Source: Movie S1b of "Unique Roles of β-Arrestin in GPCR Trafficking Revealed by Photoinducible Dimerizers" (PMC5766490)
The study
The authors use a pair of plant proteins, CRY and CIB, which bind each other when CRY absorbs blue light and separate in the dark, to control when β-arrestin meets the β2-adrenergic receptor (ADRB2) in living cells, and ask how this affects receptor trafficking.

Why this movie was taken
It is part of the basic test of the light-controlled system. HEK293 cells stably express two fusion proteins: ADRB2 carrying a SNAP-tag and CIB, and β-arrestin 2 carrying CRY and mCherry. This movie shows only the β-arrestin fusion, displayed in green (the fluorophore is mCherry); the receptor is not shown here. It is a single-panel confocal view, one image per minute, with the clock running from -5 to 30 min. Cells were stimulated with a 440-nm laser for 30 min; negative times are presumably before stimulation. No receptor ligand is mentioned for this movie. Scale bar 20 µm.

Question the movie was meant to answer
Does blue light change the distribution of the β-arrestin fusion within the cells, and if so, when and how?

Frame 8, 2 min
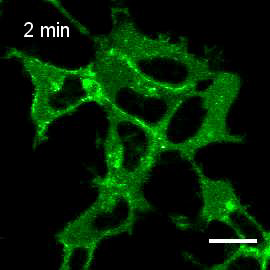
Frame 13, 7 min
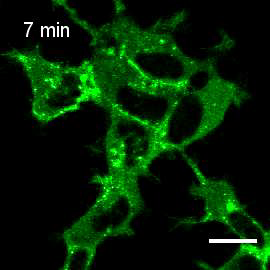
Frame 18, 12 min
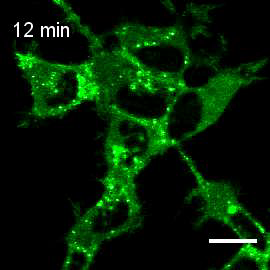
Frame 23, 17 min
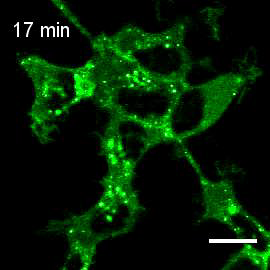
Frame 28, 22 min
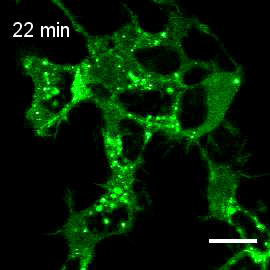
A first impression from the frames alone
One arrestin-expressing cell responds late and weakly to the same light. Seen: before light this cell has about as much diffuse arrestin as its central neighbour. After light its neighbours lose much of their cytosolic signal and gain contact lines and puncta. This cell keeps a smooth bright pool to 30 min, with a few small puncta from about 13-14 min, a growing spot at its tip, and a perinuclear body at 26-27 min. Inference: light and CRY are not limiting here. The companion movie, as noted earlier, shows less than half the receptor signal at its outer edge, so scarce receptor-CIB may cap recruitment. The long delay would fit slow collection of a small complexed pool into endosomes.

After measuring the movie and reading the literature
One cell with a receptor-poor edge responds weakly
In a field of seven measured cells given the same blue light, one cell keeps most of its arrestin spread through the cytoplasm; it has little receptor along its outer side, though not along its lower side, so scarcity of receptor is the likely but unproven reason.

The tests that would settle the cause, a receptor-to-arrestin ratio in many cells, a titration or a z-stack, cannot be run here, and the substitutes were mixed. What follows is one cell in one field.

When blue light comes on, arrestin in six of seven measured cells leaves the cytosol within minutes and settles at 0.45-0.59 of its starting level. The right-hand cell settles at 0.77, although it starts level with its central neighbour (130 against 137). The gap is present at 1 min. Whole-field signal also falls to about 0.8, and relative to that the right cell barely changes (0.97, others 0.56-0.74), so little of its pool need have been recruited. A cruder tile map separates it poorly on average (0.66 against 0.61), though its interior tiles stay at 0.75-0.86 against a median of 0.57.

The 'late' half does not hold as written. Receptor-positive arrestin spots appear by 2 min and recur at 4-10 min. Only the large bodies are late, a tip spot from about 19 min and a perinuclear body from about 26; both contain receptor.

The receptor movie offers a likely reason. Along its free right side the cell has the weakest receptor signal of six cells with a measurable free edge (104 against 310-890; confirmed by automatic edges). But its lower side carries receptor at 55-65, close to cells that respond well (69-76), and its left borders are shared and cannot be assigned. Total receptor is thus probably, not certainly, low. The other six cells show no gradient, and local receptor does not predict depletion across tiles in either recording. Scarce receptor-CIB remains my best explanation, at about 60%; slice geometry and cell state stay open. Receptor-positive bodies and a fully responding cell equally far right argue against dead CRY or uneven light. No second such cell was identified in the one independent recording.

The source prints this field in Fig. 2a, where the cell can be seen, but the text read does not discuss it; Fig. 3b and Supp. Fig. 2 are averages. The cells were drug-selected with no cloning mentioned, so uneven expression would be ordinary. That component ratio varies between cells and is critical for translocation is stated for a chemical dimerizer (PMC3844522). This is at most a new example of that known kind, useful as a caution when averaging cells. Slow collection of complexes is untested.

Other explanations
1. Focus or slice geometry: about 15%. For: single plane; the right edge is dim while the lower edge is not, as uneven edge slope could give; the cell changes shape at 7-15 min. Against: the weak response is present at 1-5 min, before the shape change, and the right edge is dim in all six pre-light frames.
2. Cell state (slow endocytosis, poor SNAP labelling, non-functional receptor): about 12%. For: the lower edge has receptor comparable with responding cells. Against: slow endocytosis alone should leave arrestin on the membrane; the edge/interior ratio shows no clear excess, but that measure is noisy (0.5-1.06). Not excluded.
3. Inactive CRY or less light: about 8%. Against: the lower-right cell, equally far right, falls to 0.49, and the right cell forms receptor-positive bodies. A partly inactive CRY pool is not excluded.
4. Display or bleaching artefact as the cause of the cell-to-cell difference: about 3%, as all cells share each frame. Bleaching or photophysics may explain much of this cell's own drop.
5. Other or mixed causes: the remaining 2%.

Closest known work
Nearest: PMC3844522 (opened, passages): rapamycin recruitment of a cytosolic phosphatase to a membrane anchor. It states that the ratio between components varied highly between individual cells and was critical for success, and that a suboptimal ratio may prevent translocation. Same: membrane-partner ratio may cap recruitment in single cells. Differs: chemical dimerizer, phosphatase, neurons and cell lines, main cause proposed is endogenous competitor. Left as new: only one arrestin/receptor example with a CRY-CIB pair.
PMC10393062 (opened, passages): iLID recruitment measured as cytosolic loss, depends on membrane anchor type; not receptor scarcity.
PMC9062429 (opened, passages): CRY2-mCherry with CIBN-CAAX; passages found contain no ratio dependence.
PMC5766490 (source, opened): shows the cell, does not discuss it in the text read.
PMC6468047 (not opened; search listing): receptor-driven arrestin translocation.

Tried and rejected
Timing onset by counting small spots: noise and an image seam before light. Arrestin edge/interior ratio: too noisy. Graded receptor-depletion relation over seven cells: none, only one outlier. Tile map of depletion against local receptor: no correlation in either recording. Possible low-receptor region in S2 (184,127): already speckled (CV about 0.3) at the start and the cell moved out of the region, so not a valid second case. Whole-field normalisation: informative but overcorrects. Last frame discounted as dim throughout.

